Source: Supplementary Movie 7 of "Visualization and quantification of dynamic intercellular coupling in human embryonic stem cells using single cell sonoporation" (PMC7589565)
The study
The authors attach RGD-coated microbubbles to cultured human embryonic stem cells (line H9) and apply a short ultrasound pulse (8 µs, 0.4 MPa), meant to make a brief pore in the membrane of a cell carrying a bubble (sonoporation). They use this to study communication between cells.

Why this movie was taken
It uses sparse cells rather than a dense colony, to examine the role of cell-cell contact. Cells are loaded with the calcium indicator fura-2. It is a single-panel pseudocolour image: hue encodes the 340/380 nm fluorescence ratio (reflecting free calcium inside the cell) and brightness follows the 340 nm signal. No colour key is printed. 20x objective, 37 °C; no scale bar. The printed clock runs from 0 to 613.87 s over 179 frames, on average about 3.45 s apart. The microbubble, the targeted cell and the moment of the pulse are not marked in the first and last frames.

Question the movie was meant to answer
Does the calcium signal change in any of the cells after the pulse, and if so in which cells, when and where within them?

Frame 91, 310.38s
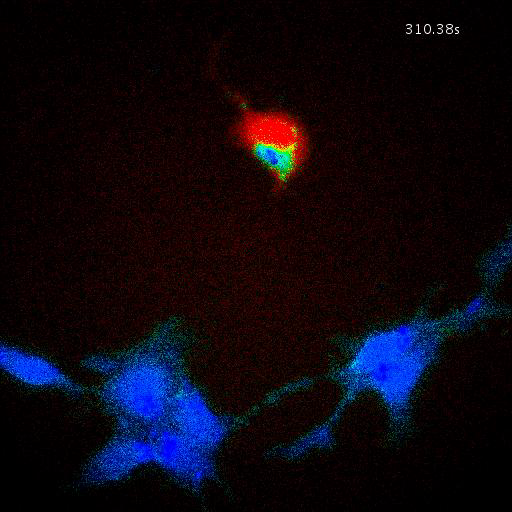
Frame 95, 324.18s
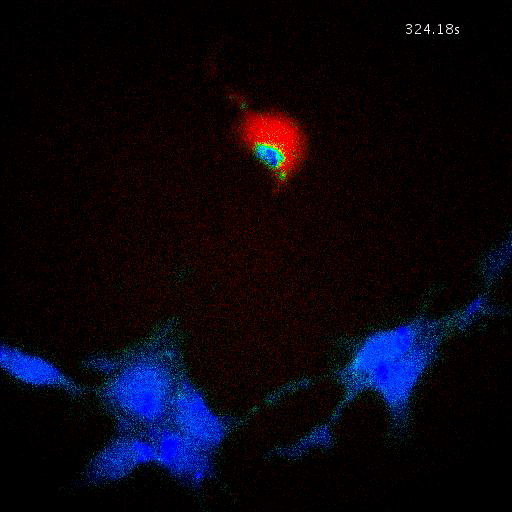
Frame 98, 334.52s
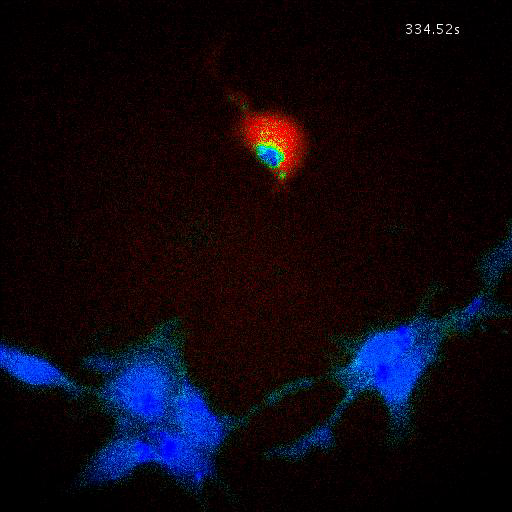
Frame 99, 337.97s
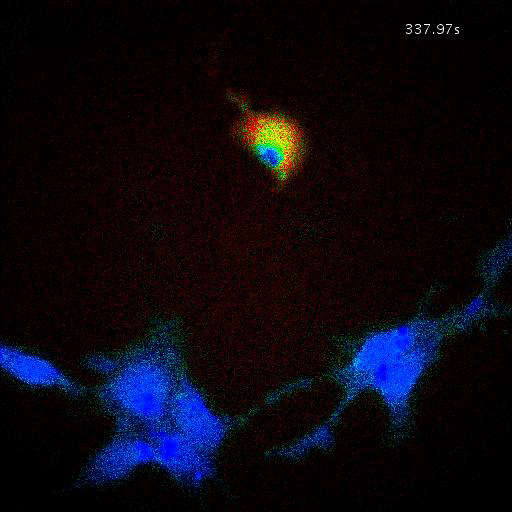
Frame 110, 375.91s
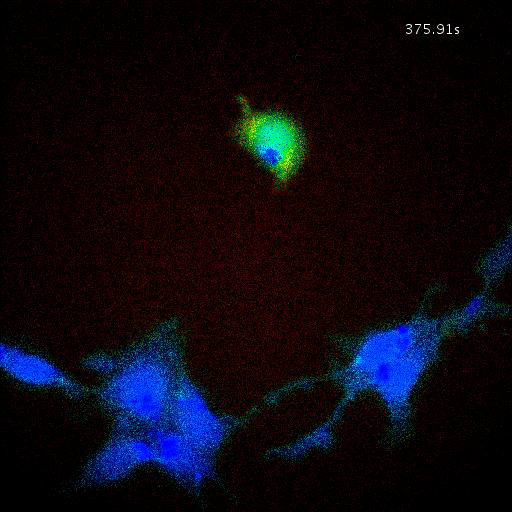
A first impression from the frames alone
The injured process is lost in two different ways: the far part fades in place and the near part straightens into a stub. Seen: the calcium rise starts along the process. The far part then dims without moving toward the body, while the near bent part shortens and straightens. The body keeps its dye and most of its outline. Inference: the pore or a break lies on the process, so the far part drains while the near part seals off and retracts. The cell may be giving up a damaged extension and saving the body, as cut neurites do. Calcium-activated protease or actomyosin contraction could drive it. Fading alone cannot separate dye loss from thinning or physical detachment.

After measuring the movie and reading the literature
A bubble-struck cell arm fades and shortens
In one stem cell, after an ultrasound pulse on a microbubble that appears to sit on the cell's thin arm, calcium rose, the arm beyond the bubble lost most of its dye roughly in place, and about 30 to 60 seconds later the arm between bubble and body pulled back into a short stub.

What would settle this finding cannot be run here: there is no membrane label, the 300 s brightfield does not resolve the process, and no inhibitor or calcium-free data exist. What follows is one process on one cell.

The lone cell carries a long bent process whose signal is steady over the first 80 frames. In frame 89 the whole process turns to the high-ratio colour while only the near edge of the body has begun to shift; the wave then crosses the body. The source figure suggests why: its arrow points to a bubble that maps, by my estimate, onto the kink in the process, where a small green-yellow spot disappears in the next frames.

The two sides then differ. Beyond the kink the 340 nm signal first rises (14 to 20), as fura-2 should with calcium, then decays (time constant about 32 s) to 30% of rest without being drawn toward the body; offset paths stay flat. Dye or volume was therefore lost. On the body side the tip stays near the kink for about 28 s at most thresholds, then moves 14-20 px (about 5-7 µm), half complete at 47-59 s. A box on the old position empties (17.9 to 0.3) while a box on the new one fills, so it is real movement. It overlaps partial recovery of body calcium. Untouched processes and neighbours hold still.

The split is less clean than first described. The near part also dims before it moves, and at the highest threshold its tip already looks shorter within about 10-20 s. The ghost shifts a few pixels sideways. A dim gap lay beside the kink before the pulse. The body's 340 signal is unchanged when its raised ratio predicts an increase, so some body dye was probably lost too.

Movie S8, the only other isolated cell, does not repeat the full pattern (0 of 1). It shows fading in place at both ends while the whole cell loses dye, so fading cannot be read as severing. A wound on the process is well supported; a complete break is about even; calpain, myosin and 'saving the body' are untested.

The paper prints early panels of the fading but, in the passages read, discusses only calcium. The nearest paper opened, PMC5832802, reports cytoskeletal loss beside bubbles and cites neurite retraction after ultrasound; repair of cut neurites is reviewed in PMC10050709. What remains new is following both sides of a bubble site on one process. It is a new case of a known kind, from one cell, and mainly a caution that where the bubble sits may shape the injury.

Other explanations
(1) Leak without severing: the far part stays joined as a dye-poor thread. About 35%. For: S8 fading in place. Less easy: the sideways move of the near part. (2) General injury or shrinkage of the whole cell, with thin parts fading first, as in S8. About 15%. For: ratio stays at 0.36, area -7%, some body dye probably lost. Against: body 340 is held here, unlike S8. (3) The far part was already a nearly pinched-off or separate piece before the pulse. Possible, not tested; for: the dim gap at the kink; against: both sides change in the same frame 89. (4) Drift, focus or display artefact: <3%, neighbours and untouched processes stable. (5) Calcium colour change alone: rejected for the far part, which ends at 30% of rest. (6) Retraction unrelated to the pulse: unlikely; process signals steady over f1-80 and change at f89.

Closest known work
Nearest opened: PMC5832802 (parts read): single-pulse sonoporation of HeLa cells with tubulin signal loss beside the bubble; its introduction cites Hu et al. 2013 for 'temporary neurite retraction and cell body shrinkage' and Chen et al. 2014 for single-site actin disruption. Same: local cytoskeletal damage and retraction after ultrasound. Left as new: following the two sides of a bubble site on one process, in one embryonic stem cell. PMC10050709 (parts read): review of membrane repair; cut neurites of cultured mammalian cells reseal progressively, with calcium entry driving calpain and cytoskeletal changes. Differs in cell type and injury. PMC7823641 (opened by keyword, no match). Not opened: PMC4006247 (Chen 2014; not in the open collection), Hu 2013 (cited only), PMC8973397 (listed only; calcium rise before fragmentation of separated axons).

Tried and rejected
Drift or focus shift. Repeated frames. Ghost as background noise (null paths flat). Dimming alone for the near part (fixed boxes show filling at the new site), though dimming does contribute early. Pure calcium colour change in the far part. Red residue as lasting high calcium: not relied on, since background noise is also red. In-place fading as proof of severing: dropped after S8. Body keeping all its dye: dropped (340 flat at raised ratio).

